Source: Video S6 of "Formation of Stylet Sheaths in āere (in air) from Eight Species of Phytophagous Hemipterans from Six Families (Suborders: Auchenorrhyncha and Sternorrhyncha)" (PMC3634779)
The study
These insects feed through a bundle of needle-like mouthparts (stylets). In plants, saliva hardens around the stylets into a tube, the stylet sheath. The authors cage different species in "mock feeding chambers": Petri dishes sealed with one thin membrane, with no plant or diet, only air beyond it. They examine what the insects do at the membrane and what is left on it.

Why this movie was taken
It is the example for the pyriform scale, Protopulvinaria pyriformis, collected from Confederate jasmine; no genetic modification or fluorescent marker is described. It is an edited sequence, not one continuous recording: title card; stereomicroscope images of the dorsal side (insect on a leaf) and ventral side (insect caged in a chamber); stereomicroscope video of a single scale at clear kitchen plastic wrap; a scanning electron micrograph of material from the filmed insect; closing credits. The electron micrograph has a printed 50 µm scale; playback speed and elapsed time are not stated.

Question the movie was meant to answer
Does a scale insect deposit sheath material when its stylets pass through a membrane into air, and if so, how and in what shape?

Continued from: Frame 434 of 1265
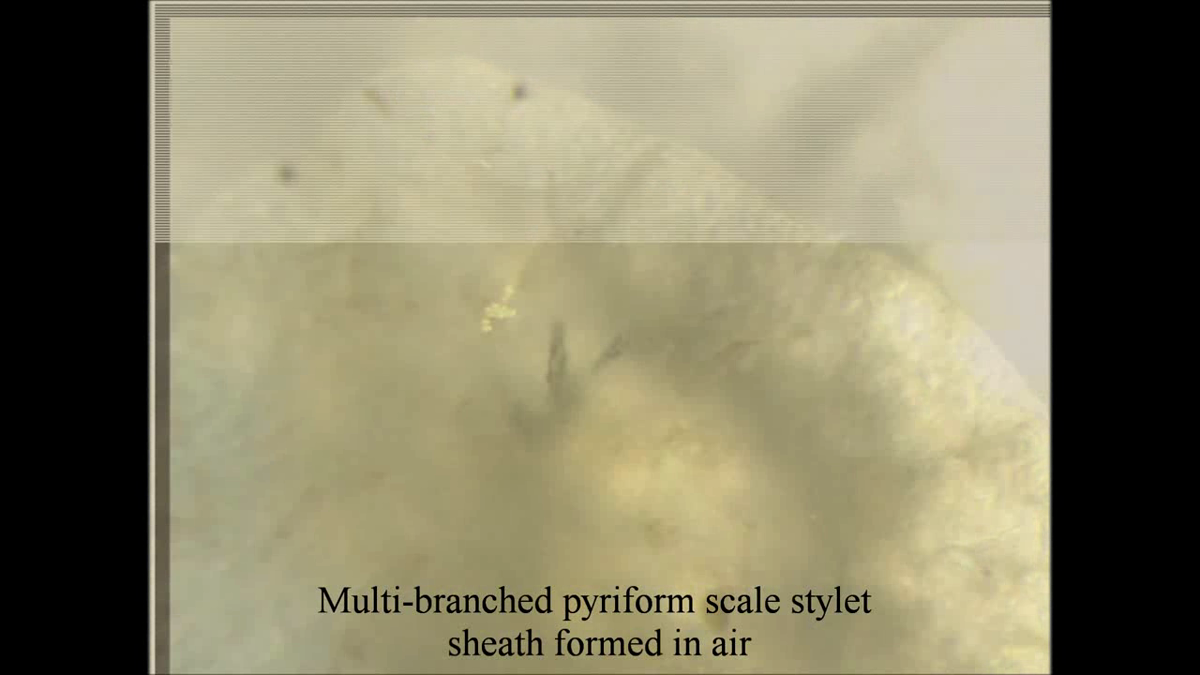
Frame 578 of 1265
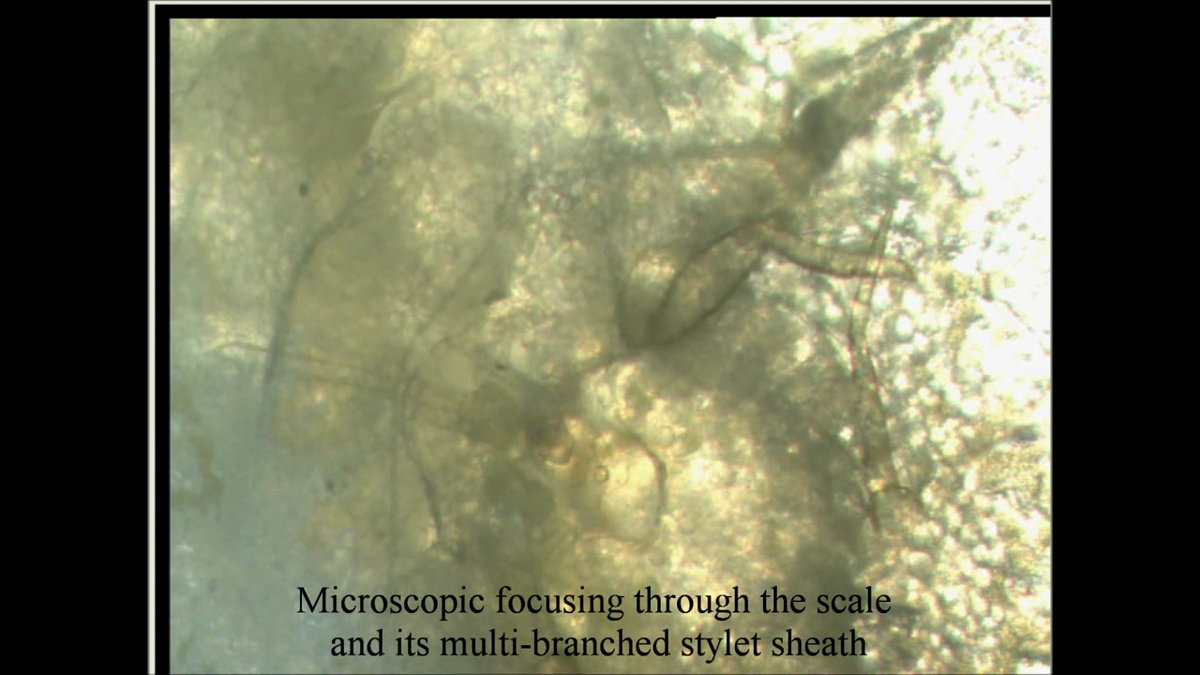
The scale's sheath stands out from its body as a set of finished branches in air. The caption says the operator is focusing through the specimen, so this sequence is a tour in depth, not a record of secretion. The dark, rough-edged arms are sharp first, then their shared base, where the oblique arm can be traced down to join the upright one beside a short hooked branch. Only afterwards do the insect's own tissues sharpen. That order supports sheath over stylets or appendages, and fits saliva set along several stylet paths from one puncture. The arms hold their shape without plant tissue, so the saliva must already have stiffened.

The body plane shows a bent, jointed leg, motionless as it sharpens. A rounded structure near the sheath base is probably the labium or nearby mouthpart cuticle; fine branching lines may be tracheae, and globules toward the flank may be fat body. The earlier bright bead cluster may be this same sheath under different lighting. Neither stylet movement nor saliva release is seen.

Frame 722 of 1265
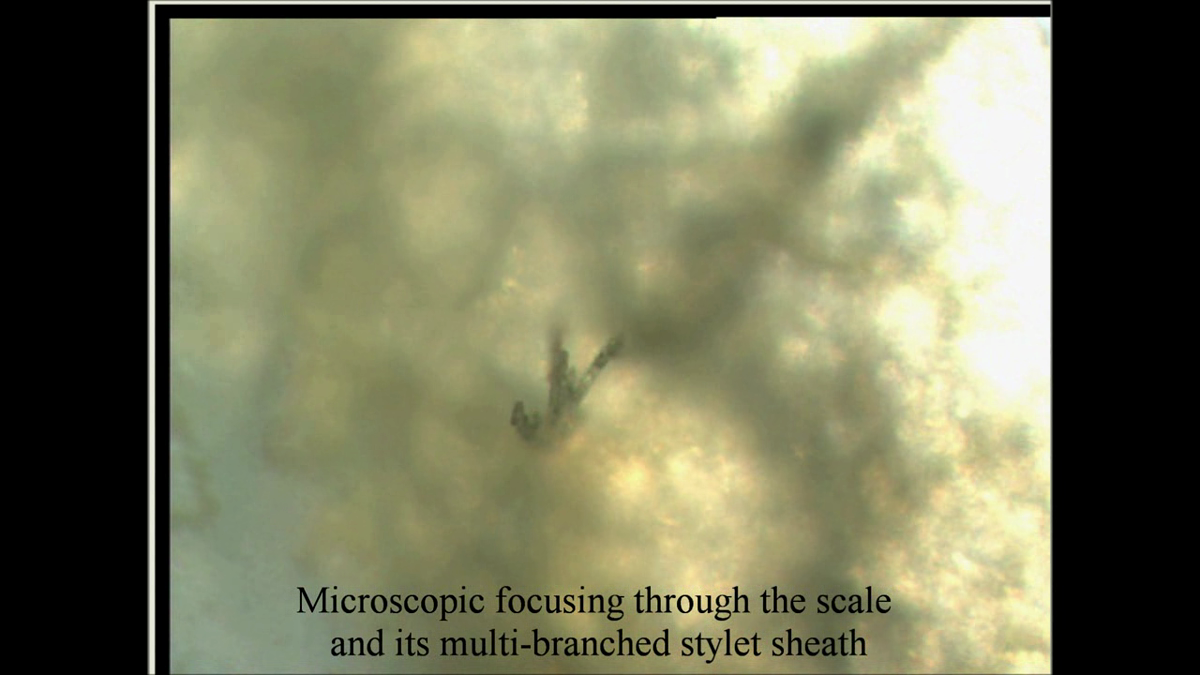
The scale adds nothing to its sheath here. Focus first goes deeper into the body, past the leg, and shows a narrow hairpin: two thin, near-parallel lines run inward from the mouthpart region and join in a rounded end. This is probably the looped part of the stylet bundle inside its pouch, or the pouch wall. Psyllid nymphs also hold retracted stylets in a loop (PMC3608565). Its visible limbs are about twice the projected length of the upright sheath arm, so a small change of loop could supply a long reach. The loop does not lengthen or shorten while it is in focus, so no stylet advance or withdrawal is seen.

Focus then returns outward. The leg and the fat-body-like globules sharpen again in unchanged positions, then blur. A short stub on the side of the base away from the hook comes next, then the hook and the oblique arm, then more of the upright arm. The branches therefore project beyond the ventral surface at several heights.

The arms look lumpy and granular, unlike bare stylets. That would fit gelling saliva released in small pulses as the stylets changed heading at each fork, though uneven continuous flow could look similar. The mechanism is still inferred from shape.

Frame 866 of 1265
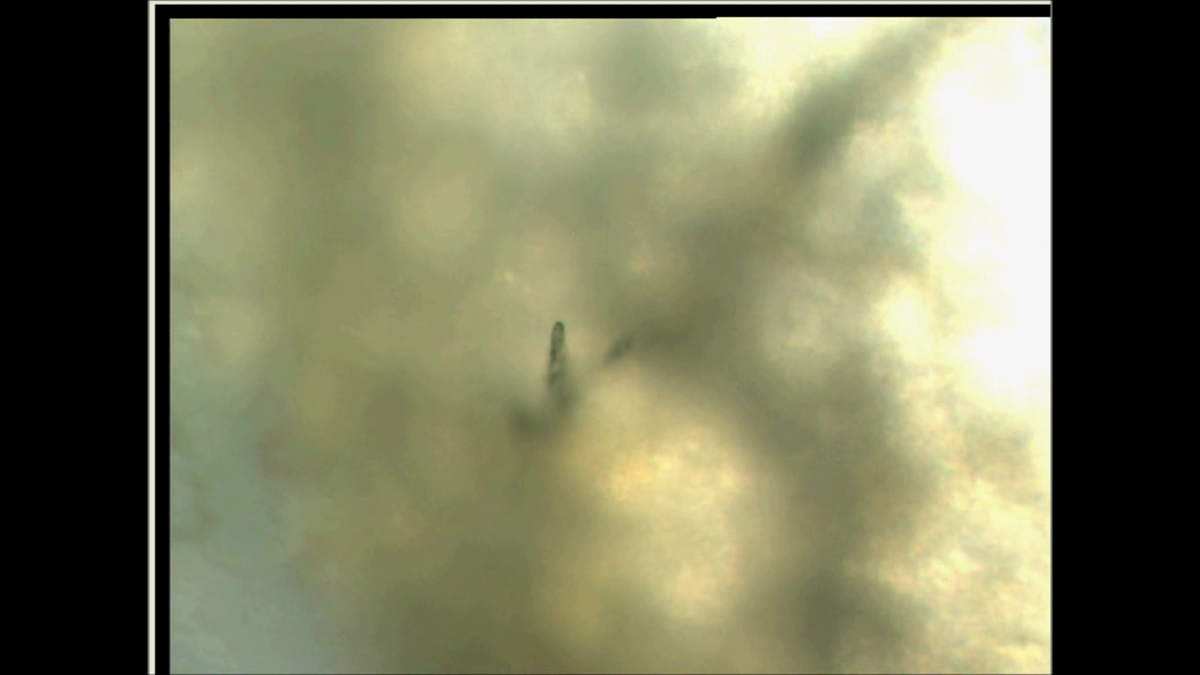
The scale's sheath remains a finished, rigid deposit, and the focal sweep now shows how far its branches reach. Focus dips briefly toward the shared base and hooked branch, then moves outward. The hook and base blur first, while the outer end of the oblique arm stays visible longer, so that arm slopes away from the body. The upright arm's end sharpens last, confirming that it extends furthest into the air.

That end is rounded, with no bare stylet projecting from it. A blunt cap would fit a last portion of gelling saliva setting over the tip, either after the stylets withdrew or with them still inside. The arm is also narrow and fairly straight here, with dark and pale patches along its length, as expected if saliva set in successive portions around an advancing bundle. Optical texture could mimic those divisions, and whether the arm is hollow or sealed cannot be told here. The arm does not lengthen and no droplet appears, so it came into focus rather than grew.

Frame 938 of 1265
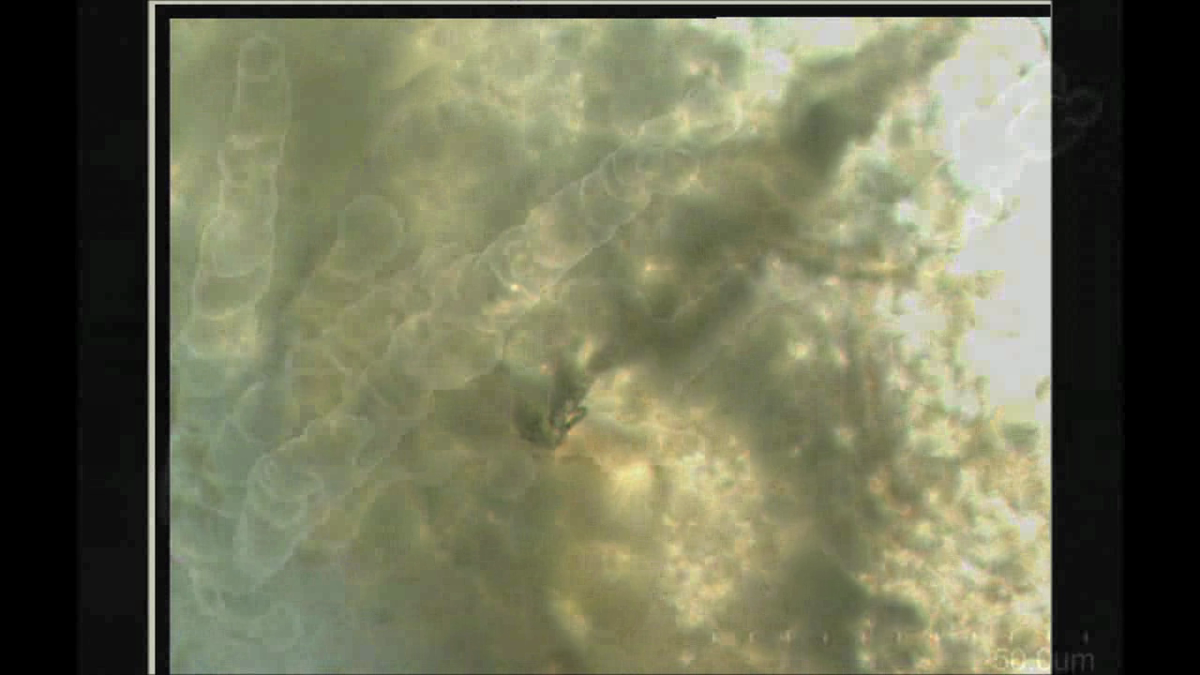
The scale's sheath is still not growing. Focus returns from the tip of the upright arm through the oblique arm and hook to the shared base, and the globules in the body sharpen last. The upright arm fades because its end lies further out in the air, not because it is withdrawn.

The electron micrograph of sheath material now begins to show through, and it strengthens the case for stepwise secretion. The branches are rows of rounded, overlapping segments, like stacked beads, so the divisions seen earlier were probably real structure, not optical texture. Each bead probably records one small portion of gelling saliva that set before the next was added as the stylets advanced; uneven continuous flow now fits less well. Arms and a short side branch end in rounded tips, as the blunt upright arm did. Judged by the faint 50 µm scale, an arm is very roughly 8 µm wide. Secretion itself remains unseen.

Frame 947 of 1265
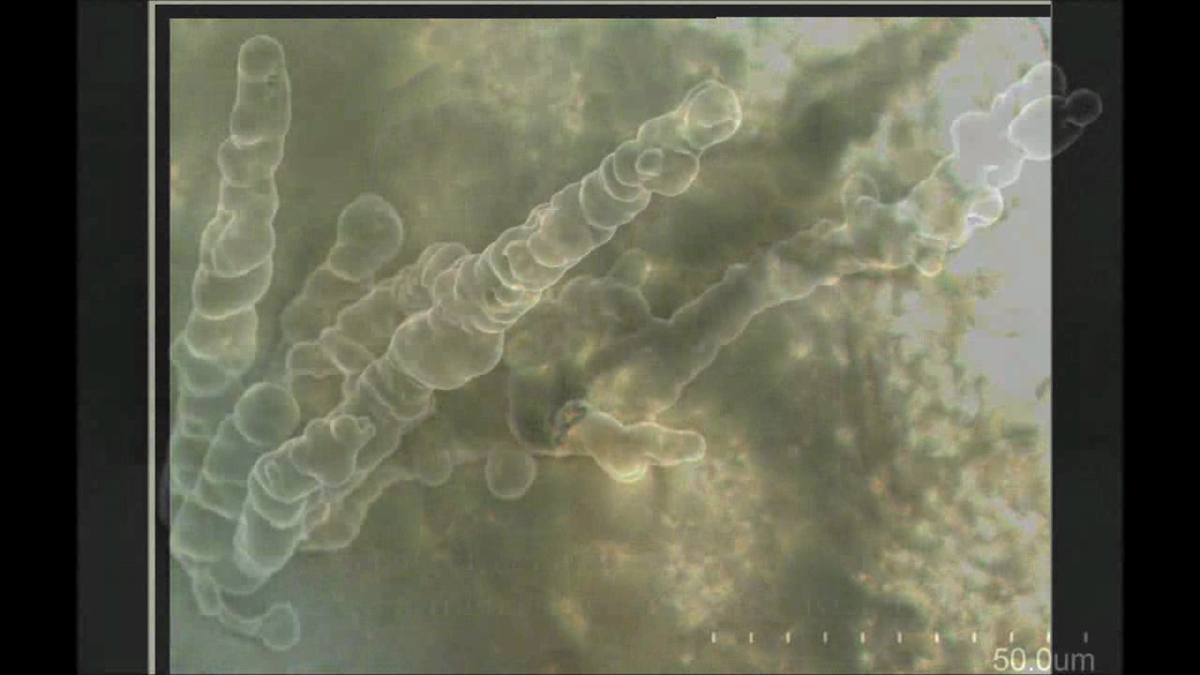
The scale's sheath does not grow here: the micrograph is replacing the live view, and beads that seem to appear along the arms were already set. The deposit is more branched than the live focal planes suggested. Several arms fan out from a crowded region that is probably near the membrane puncture, as expected if the stylets pulled back and advanced repeatedly on new headings.

The beads keep distinct borders where they overlap, so each portion of gelling saliva probably rounded up under surface tension and at least skinned over before the next arrived; fully liquid drops would have merged. In aphid sheaths each such bead has been read as one pulse of gel saliva (PMC3462764). Bead length varies, with thin, tightly stacked segments midway along the longest clear arm and longer ones in the upright arm. Stylet advance per saliva pulse was therefore probably uneven. Knobs and short stubs on the flanks may be abandoned side probes. By the 50 µm scale, arms are roughly 7–14 µm wide. No lumen or stylet is visible inside.

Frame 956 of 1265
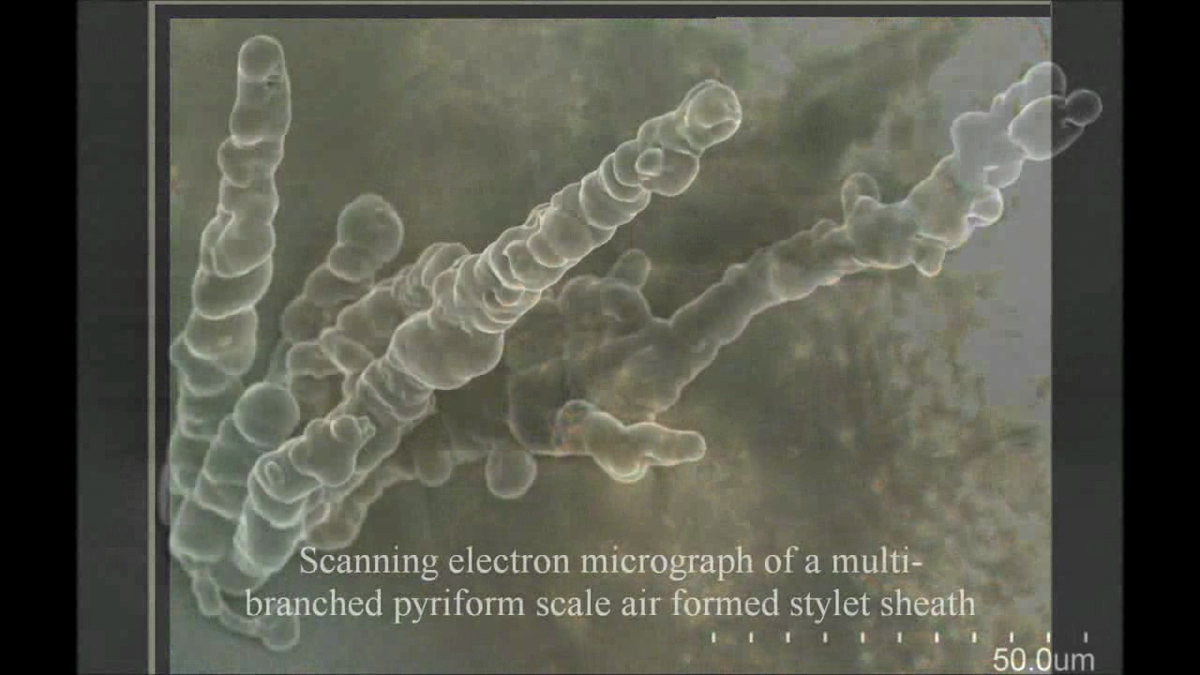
The scale's finished sheath does not change as the micrograph clears, and the caption now identifies the branched deposit as an air-formed stylet sheath, settling the earlier doubt about wax or appendages.

The arm furthest from the crowded base shows that secretion was not equally beaded everywhere. Its middle stretch is a slimmer shaft, about 6–9 µm wide by the printed scale, with long segments and only shallow constrictions between them, before it swells into large beads with several side knobs. The stylets probably advanced further there for each small portion of saliva, or each portion was still soft enough to blend partly with the last. The segment borders remain, so the flow was probably still pulsed rather than continuous. The knobby end suggests slower advance, larger portions or repeated short changes of heading.

The beads look full and rounded rather than collapsed, as expected of saliva set into a self-supporting solid, although the specimen preparation is not stated. No clear stylet opening is visible at the very tips.

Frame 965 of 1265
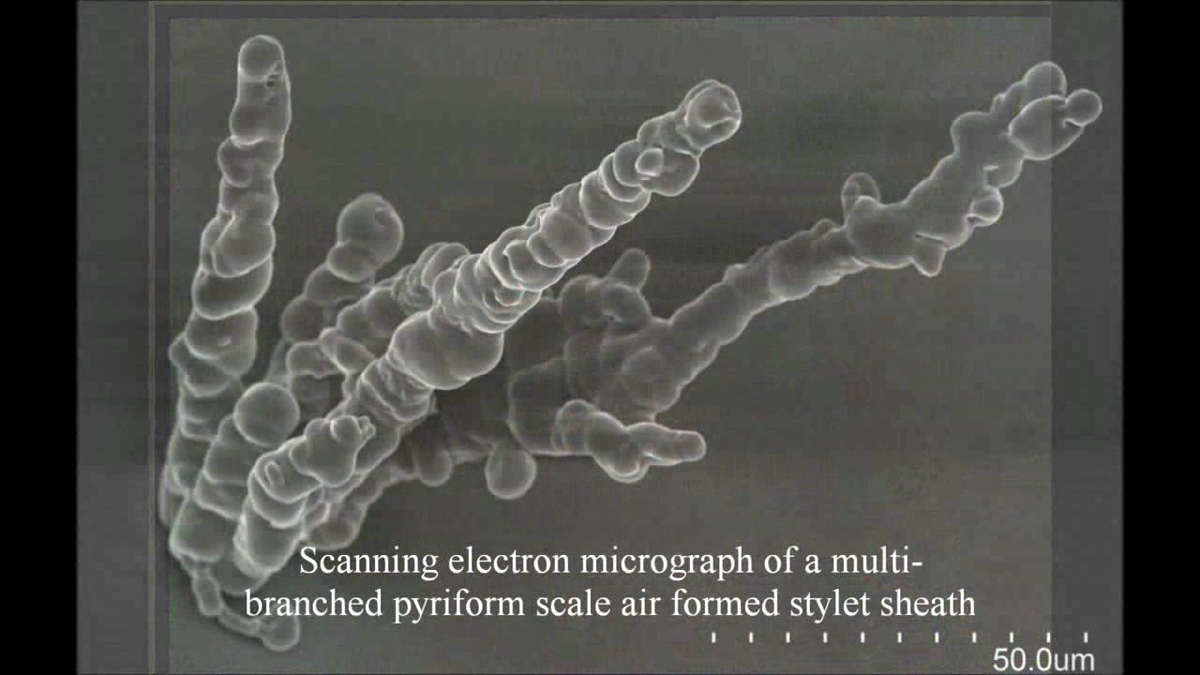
The scale's finished sheath does not change as the last of the live view clears, but its reach can now be judged. The longest clear arm spans roughly 90 µm in projection by the printed scale, and the upright and far arms about 60–70 µm. If each arm marks a stylet path, the insect pushed its stylets repeatedly through open air over many bead lengths, so tissue contact was not needed to sustain probing or secretion.

The far arm ends in a fork, a rounded lobe beside a large bead carrying a smaller one. The stylets probably changed heading there at the very end. Smooth, nearly spherical beads about 8 µm across sit near the crowded base, as expected if saliva was released with little stylet advance and surface tension rounded it before it set.

The longest arm's tip has a curved crease, perhaps a sealed stylet exit or just overlapping saliva; no open canal is evident.

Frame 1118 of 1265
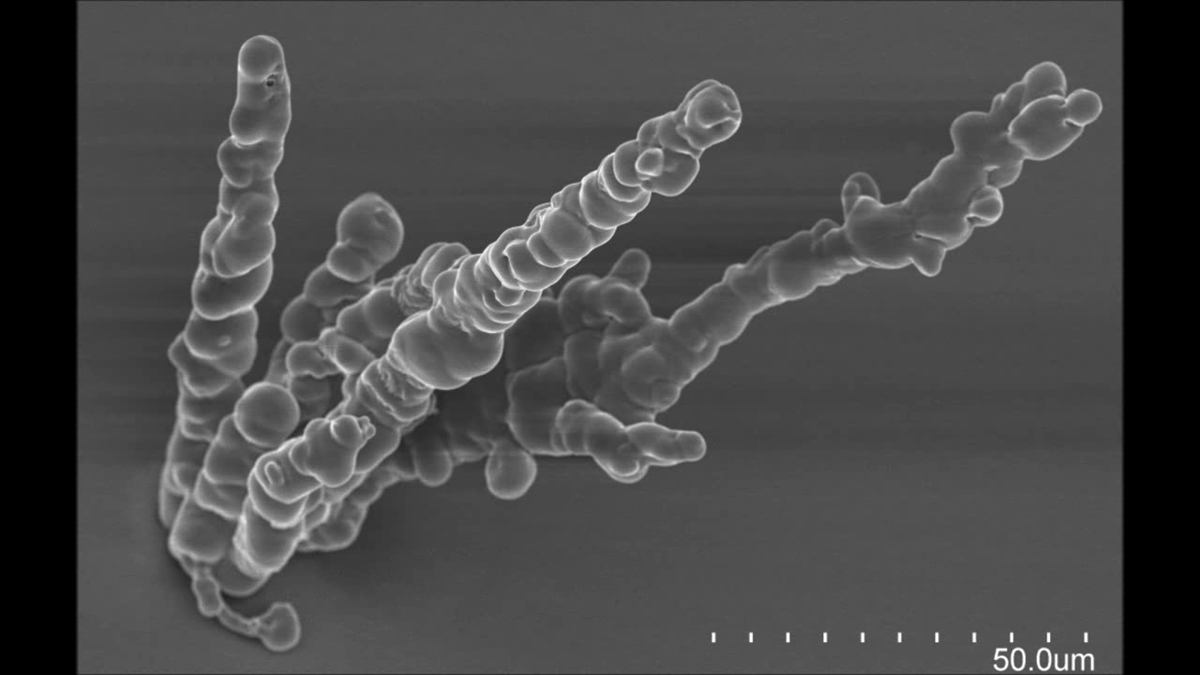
The scale's sheath is unchanged, as expected of hardened saliva in a still micrograph, but the fading caption uncovers its lower end. Several arms converge there, making it the likelier membrane puncture, while the far arm and a short forked branch leave a broader mass some distance away. If so, the stylets sometimes withdrew only partway, to this second hub, before taking a new heading, although overlap in projection could mislead.

From the convergence point, a thin, kinked strand ends in a knob. At roughly 2–3 µm wide by the printed scale, it is much slimmer than the arms. It may be a thread of saliva drawn out by moving stylets, or a probe with little saliva.

Tiny dark pits, the clearest about 1 µm across, lie just below the upright arm's end. They could be bubbles, damage or an incompletely sealed exit. In aphid sheaths an empty canal remains after the stylets withdraw (PMC3462764), but whether this sheath is hollow remains unsettled.

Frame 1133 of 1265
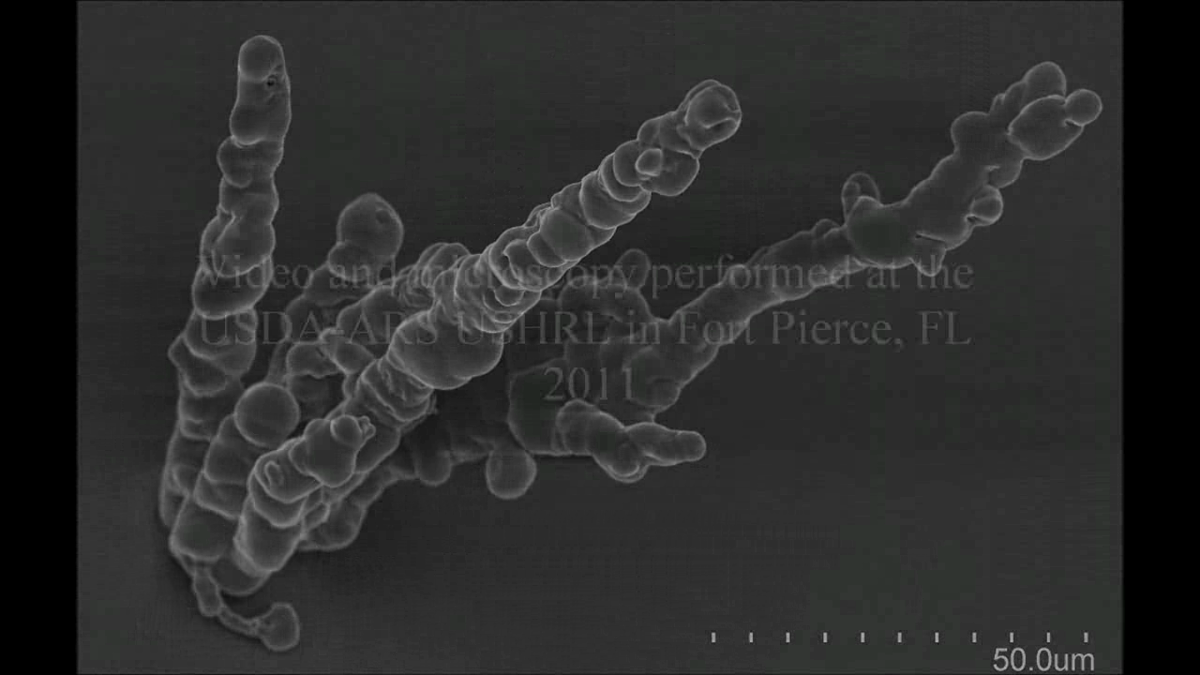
The scale's sheath does not change here. The still micrograph fades evenly into the closing credits, with every bead and branch in place, so the dimming is not loss of saliva.

One detail near the convergence point adds to the question of stylet exits. A bead on a short, stubby arm carries an oval raised rim, roughly 2 by 3–4 µm by the printed scale. It could be a side exit plugged as the saliva set, or just a small bead that sank or collapsed. Like the pits on the upright arm, it does not show whether a canal runs inside.

The footage therefore answers the question in part. This scale left a rigid, branched, mostly beaded sheath in air, so its saliva needs no plant tissue to set or hold shape. Pulsed secretion with repeated partial stylet withdrawal remains the best explanation, but it is inferred from the finished form: neither stylet movement nor saliva release was shown, nor any timing.

